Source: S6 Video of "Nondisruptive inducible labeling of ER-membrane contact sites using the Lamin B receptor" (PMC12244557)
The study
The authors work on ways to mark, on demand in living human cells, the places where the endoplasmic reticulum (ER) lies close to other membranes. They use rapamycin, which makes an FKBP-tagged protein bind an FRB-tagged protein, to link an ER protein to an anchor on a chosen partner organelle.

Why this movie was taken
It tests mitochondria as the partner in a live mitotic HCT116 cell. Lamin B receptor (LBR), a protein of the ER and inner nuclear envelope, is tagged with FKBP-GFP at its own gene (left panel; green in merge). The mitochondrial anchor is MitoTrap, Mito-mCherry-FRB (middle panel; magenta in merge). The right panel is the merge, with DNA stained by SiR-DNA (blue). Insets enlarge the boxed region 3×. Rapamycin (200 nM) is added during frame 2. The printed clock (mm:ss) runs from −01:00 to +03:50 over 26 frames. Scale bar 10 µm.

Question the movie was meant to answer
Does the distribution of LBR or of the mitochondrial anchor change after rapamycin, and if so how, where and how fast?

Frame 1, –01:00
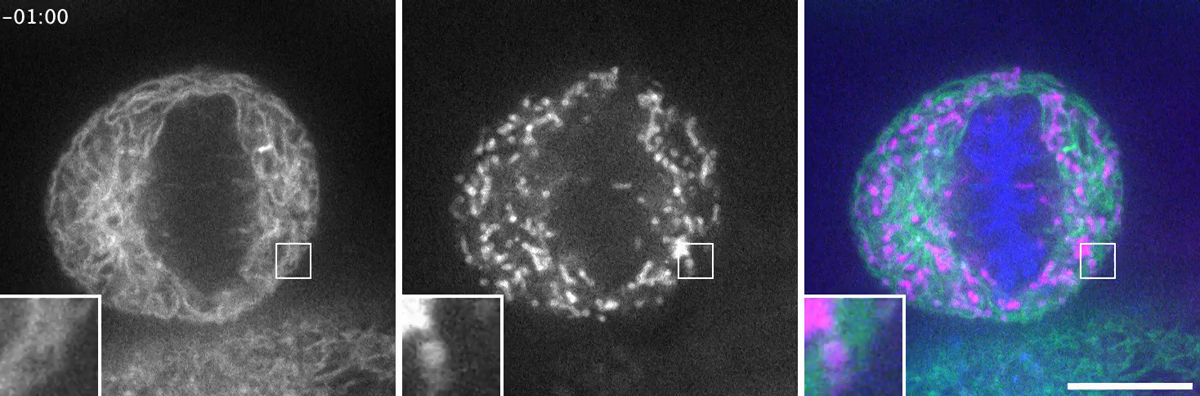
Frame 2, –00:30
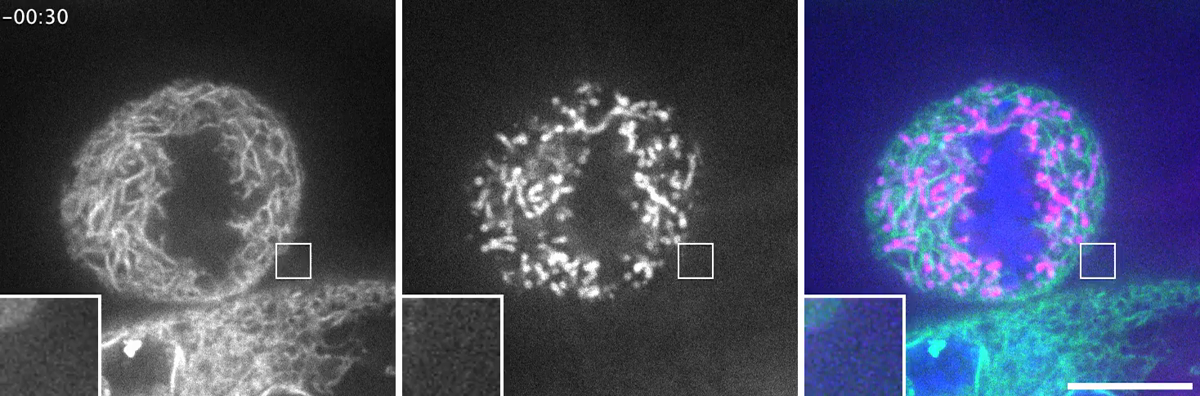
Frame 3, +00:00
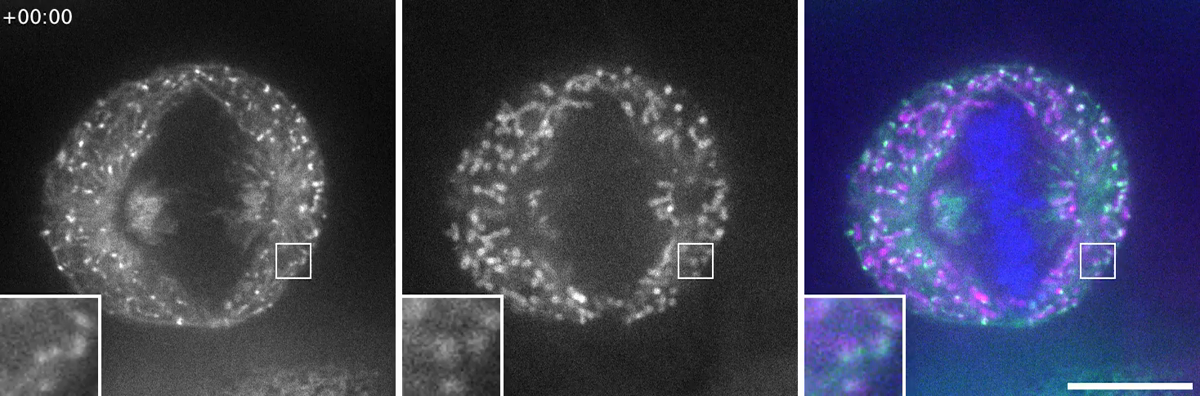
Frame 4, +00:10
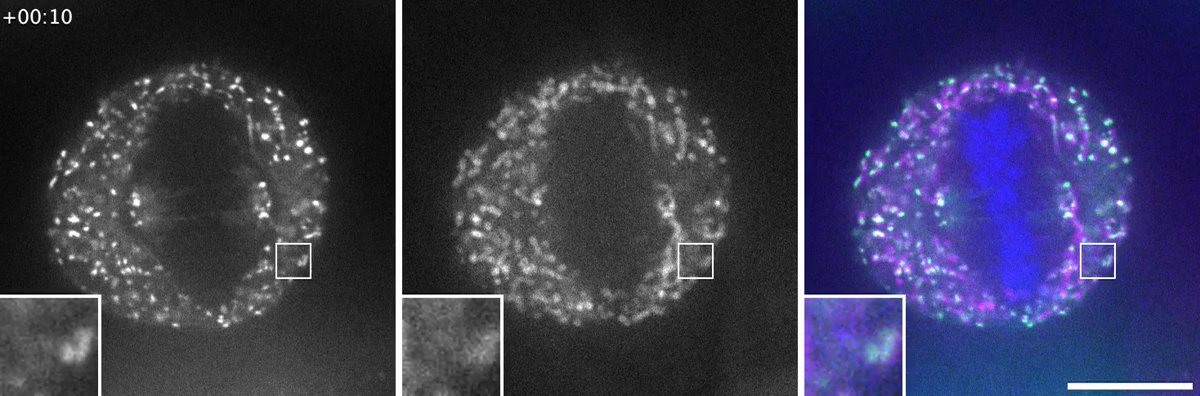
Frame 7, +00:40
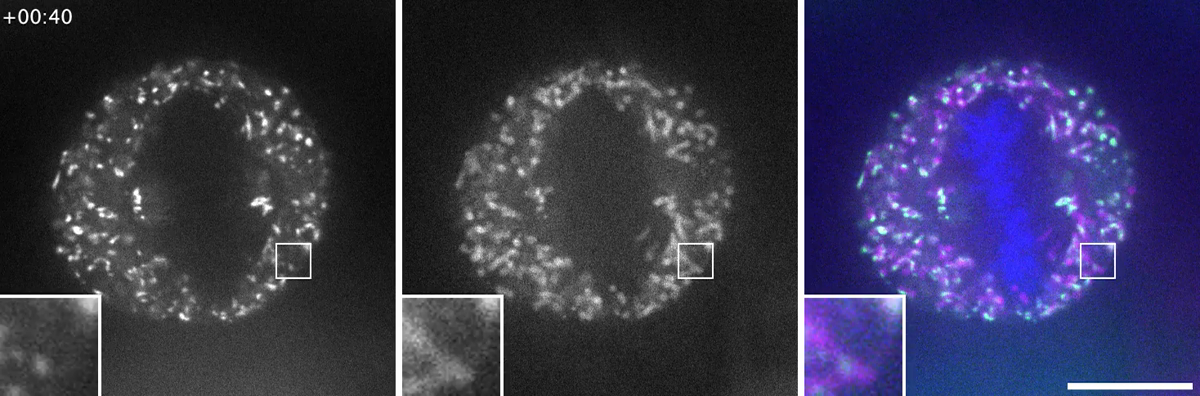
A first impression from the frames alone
LBR leaves the ER network almost completely for small fixed patches on mitochondria instead of coating them. Frames: LBR is a continuous network at –00:30, spots at +00:00, and mostly spots and short bars by +00:10. MitoTrap stays spread along whole rods. Knowledge: mitotic LBR is mobile in the ER, and rapamycin bridges FKBP and FRB only where they come within reach. Inference: an ER-wide pool drains into pre-limited sites and then stops. A tether free to zipper the membranes together should keep spreading along each mitochondrion. LBR may therefore report existing contacts while extending them little, which is unusual for a forced tether.

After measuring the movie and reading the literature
LBR gathers in small patches on mitochondria
In one dividing cell, within about 10–20 seconds of the first patches, the ER protein LBR gathered in small spots on mitochondria and did not go on to coat them, which is the result the source paper was written to report.

When an ER protein is forced to bind mitochondria it can be caught where the organelles already touch, or pull the ER around each mitochondrion. The first reader saw capture without coating. In this one cell that holds, with limits that come first.

The words 'almost completely' are not shown. Off-mitochondrial LBR falls by about half in raw light, but total light falls too; relative to the total the loss is about 30–40%, and a second mask shows no clear relative loss. What is plain is that the ordered network is replaced by haze and spots. There is also slight early spreading: coverage at a fixed threshold rises from 0.42 to 0.52 between +00:10 and +00:50, then shows no trend. 'Fixed' positions were not testable.

What is confirmed: LBR and MitoTrap go from uncorrelated to 0.66 by +00:10 and stay near 0.7. Of LBR-spot area, 0.79–0.90 lies on mitochondria from then on, against 0.18–0.28 for shifted masks. Spots stay about 0.6 × 0.4 µm. Coverage by Otsu threshold is 0.39 at +00:10 and 0.40 at +03:50.

Sec61β on the same anchor, in one other cell, outlines mitochondria and reaches 0.79–0.83 on the same measure, so coating would have been detected. Two weaker measures did not separate the two proteins well. LBR forms spots with two other anchors; no comparable relocation appears without an anchor. No other movie repeats LBR with MitoTrap.

The source paper reports all this. It cites this movie for cluster formation in about 20 s at the expense of ER fluorescence, measures perimeter coverage, and did the EM test the reader asked for: contact area did not differ with rapamycin, in 3 and 4 cells. Support for 'existing contacts, extended little' therefore comes from the paper, not from this movie. A related forced capture, of IP3R3 at mitochondria without luminal ER change, was published earlier, though there the protein surrounded mitochondria.

Cause is untested. Growth may stop because sites are limited or because free LBR runs low: the off-mitochondrial to spot ratio keeps falling as coverage levels off. A reviewer pressed abundance or availability; the authors disagree and suggest IP3-receptor affinity. The finding is real in outline but is the published claim, so little is new.

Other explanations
(1) Limited free LBR, rather than limited sites, stops growth; not excluded, about 30% as an important contributor (can act together with the main account). For: the off-mitochondrial to spot ratio falls 0.21 (frame 4) to 0.17 (frame 8) and 0.14 (frame 26) as coverage levels off; a reviewer argued abundance or availability through three rounds. Against: overexpressed LBR still forms spots and low Sec61β still covers larger areas at the plasma membrane (text); the reviewer disputed this.
(2) Rapamycin creates or slightly enlarges contacts; about 20%. For: early coverage rise, spots near the optical limit, 3 vs 4 EM cells. Against: Fig 4C,D, a difference not detected rather than equality proved.
(3) ER collapse; about 3%. Against: Sec61β network persists in S3, 1 movie, plasma-membrane anchor.
(4) Protein aggregation; about 3%. Against: overlap 0.79–0.90 vs chance 0.18–0.28.
(5) Focus, bleaching or saturation as the cause of the spots; under 2%. They do affect the depletion estimate.

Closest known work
PMC12244557 (opened; source): same construct, anchor, drug, cells and conclusion. Left over here: only the overlap-versus-chance and coverage-versus-time numbers for this one cell.
PMC9646835 (opened, passages): rapamycin links IP3R3-mRFP-FRB to an outer-mitochondrial FKBP; IP3R3 is captured at the interface while luminal ER-CFP is unaltered. Same: forced capture of a mobile ER protein without gross ER change. Different: IP3R3, interphase HEK cells, and STORM shows it tightly surrounding mitochondria rather than in patches.
PMC11318672 (opened, passages): rapamycin locks REEP5 to MFN1/2, raising overlap and causing hyperfusion. Different outcome: tethering disturbs mitochondria.
Earlier linkers expanding coverage from about 10% to 30–90%: known only from the source's introduction.
Zhao et al. 2024, LBR–IP3R–VDAC2: known only through; search a check did not find it.

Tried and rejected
Spot fraction of total light as depletion: lower bound only; in frames 1–2 the threshold picks up network. First S7 comparison rejected because box lines and bright aggregates entered the mask; repeated. CV along mitochondria dropped as a discriminator (S7 LBR-channel equivalent 0.22–0.37, MitoTrap 0.36–0.44). Raw off-mitochondrial fall (76 to 30) not used alone, because total light also falls. Haze correction in frame 2 fails (negative value; other focal plane). Tracking single spots not attempted: 10 s interval, one plane, moving mitochondria.

